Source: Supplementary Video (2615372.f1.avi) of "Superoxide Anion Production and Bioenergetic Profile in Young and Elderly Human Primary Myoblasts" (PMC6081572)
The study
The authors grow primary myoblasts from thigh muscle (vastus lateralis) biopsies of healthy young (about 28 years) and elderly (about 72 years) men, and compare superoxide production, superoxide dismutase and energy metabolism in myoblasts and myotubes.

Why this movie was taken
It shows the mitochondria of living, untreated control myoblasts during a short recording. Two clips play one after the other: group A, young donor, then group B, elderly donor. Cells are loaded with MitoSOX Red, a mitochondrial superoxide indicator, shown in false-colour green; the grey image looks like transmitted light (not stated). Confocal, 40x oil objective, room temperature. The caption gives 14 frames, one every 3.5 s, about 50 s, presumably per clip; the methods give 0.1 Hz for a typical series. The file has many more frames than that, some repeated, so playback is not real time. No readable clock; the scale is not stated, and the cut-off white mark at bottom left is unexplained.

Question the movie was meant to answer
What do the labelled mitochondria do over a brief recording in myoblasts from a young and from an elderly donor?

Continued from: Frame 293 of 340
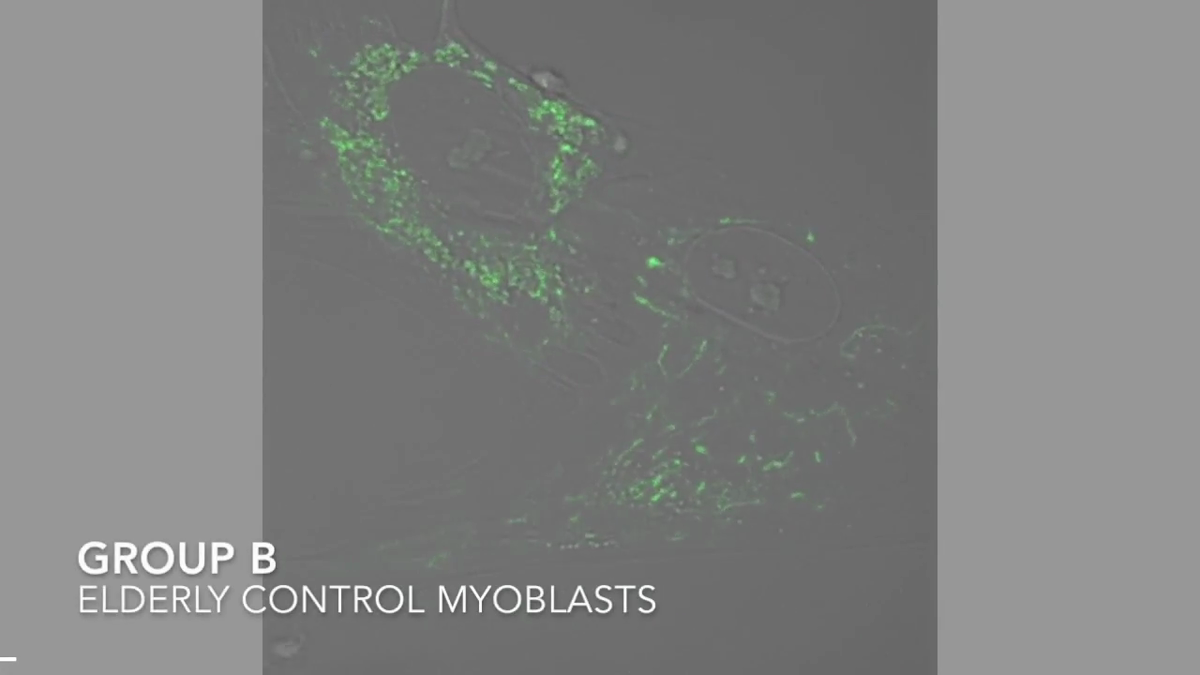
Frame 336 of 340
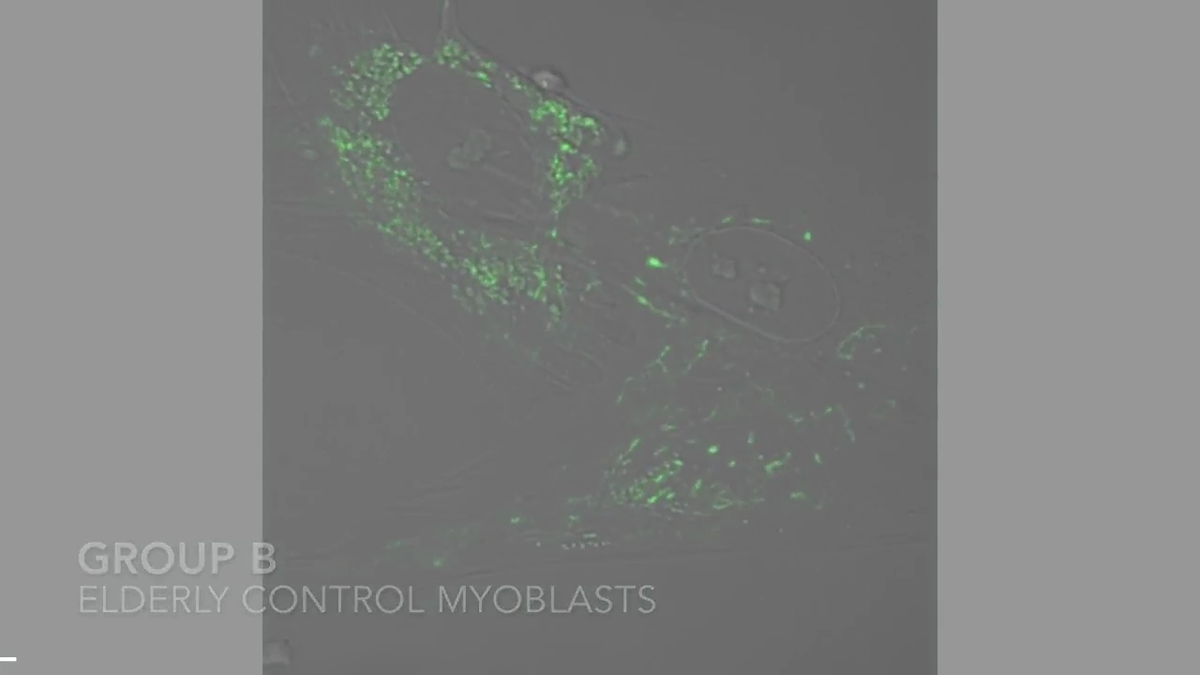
The elderly donor's myoblasts end the clip with their mitochondria still being locally rearranged, within the same perinuclear collar in one cell and scattered network in the other. In the sparser cell, the wavy thread loses its continuous middle and remains as separate short pieces beside its bent outer limb. Fission could do this, but with MitoSOX now below 40% of its starting level, thin stretches may simply have become too faint to see or left focus. Near the nucleus, the bent thread and the curved tubule become more beaded. A thin arm with a bright tip again extends from the bent thread, leaving it on the same side as the arm that faded earlier, so that arm had probably tilted or dimmed out of view rather than been cut off. The rounded body at the nuclear edge becomes rod-like again, so its rounding was probably a passing bend or tilt rather than lasting swelling.

MitoSOX stays mitochondrial and both nuclei remain nearly clear. Across both clips, mitochondria bend, stretch and make or lose apparent contacts without obvious dye release. With so few cells, bleaching and drifting focus, I cannot infer an age difference in dynamics or superoxide.

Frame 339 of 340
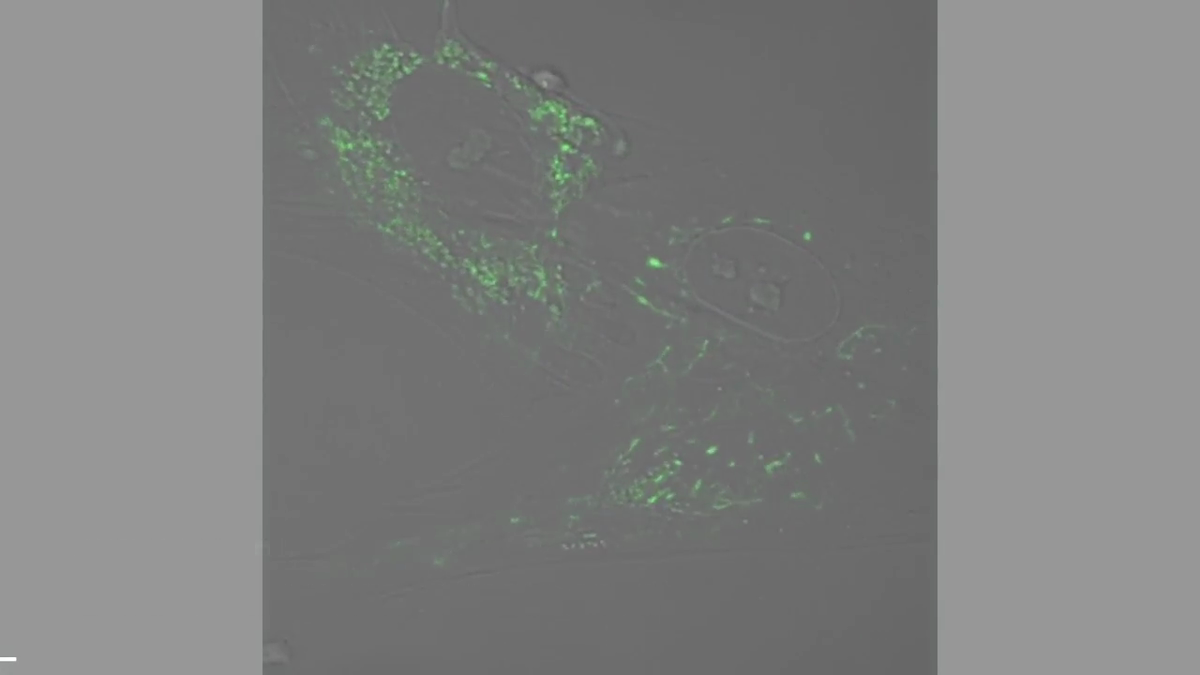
The elderly donor's myoblasts show no real change in these last few frames: the crowded cell keeps its perinuclear collar of short mitochondria, and the sparser cell keeps the same rods, beaded threads and separate pieces of the wavy thread. MitoSOX stays in mitochondria and both nuclei remain nearly clear, so the dye is still being retained. Only the title fades.

Because the file repeats images, these frames may all show one recorded moment, so this stillness does not mean that mitochondrial movement has stopped. It also cannot settle whether the wavy thread was cut by fission or partly left the focal plane, which would need later time points or a stack of optical sections.

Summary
Human myoblasts keep their mitochondria as tubules and grains that motors can move and that fission and fusion can reshape. Membrane potential draws MitoSOX into them, and oxidation makes it fluoresce. The file has no readable clock, so I give frame numbers. The young clip holds 53 distinct images and the elderly clip about as many, which does not fit 14 images in about 50 s; at 3.5 s per image each clip would last about three minutes.

In the young donor's cell (frames 1-161), mitochondria cluster at both nuclear poles. Beyond the sparser pole, a branched form sends out a tubule and becomes a long thread by frame 46, then separates into two offset pieces by about 62, probably by fission. A hooked neighbour turns round to grow a tail toward the nucleus by 91 and travels inward by 134. Its tail then breaks off and joins the polar cluster, while its bulb meets one of the pieces.

In the elderly donor's field (frames 162-340), one cell keeps a collar of short mitochondria around its nucleus, while its neighbour keeps scattered rods and threads. These bend, shorten, curl and touch briefly. MitoSOX falls below 40% of its starting level in both cells alike, probably through bleaching. Signal stays mitochondrial and all nuclei remain nearly clear, with no sign of widespread depolarisation.

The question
The movie answers partly. In both donors' myoblasts, labelled mitochondria bend, stretch, move and gain or lose apparent contacts while nuclei and cell borders largely hold still. Frames 46, 91, 134 and 161 show this best for the young donor; 205, 249, 293 and 336 show it less certainly for the elderly donor because the dye fades and focus drifts. True fission and fusion remain unproven in single optical sections.

The movie does not show an age difference. Each clip shows only a few cells, display brightness differs, the young clip is partly saturated, and the elderly donor's neighbouring cells differ strongly from each other. Nor does it measure superoxide production, since MitoSOX signal also depends on uptake, bleaching and focus.

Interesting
First, mitochondria in the young cell may be exchanging partners. A thread splits (47-62), and later a neighbour loses its tail to the polar cluster while its bulb meets one of the split pieces (134-148). A narrow gap reopens at that last contact by 157. I am moderately confident in both splits and unsure of any fusion. Photoactivatable matrix GFP would test content mixing; Drp1 or mitofusin knockdown would test the machinery.

Second, neighbouring cells from the elderly donor differ in arrangement and MitoSOX signal (162-339). I am confident in the contrast but not its cause: cell-cycle stage, differentiation, stress or a non-myogenic cell could explain it. Desmin, MyoD and cell-cycle staining, with TMRM for potential, across many cells and donors would help.

Third, rings appear in the young cell's cluster (frame 1) and throughout the elderly collar's recording. In the elderly donor's other cell, a rod curls into a ring and is a rod again (249-284), so at least one ring is a bent tubule. The collar's smaller rings could still be swelling from stress, dye or light. Fast z-stacks at 37 °C with a matrix marker, varying light dose and MitoSOX, would separate these.

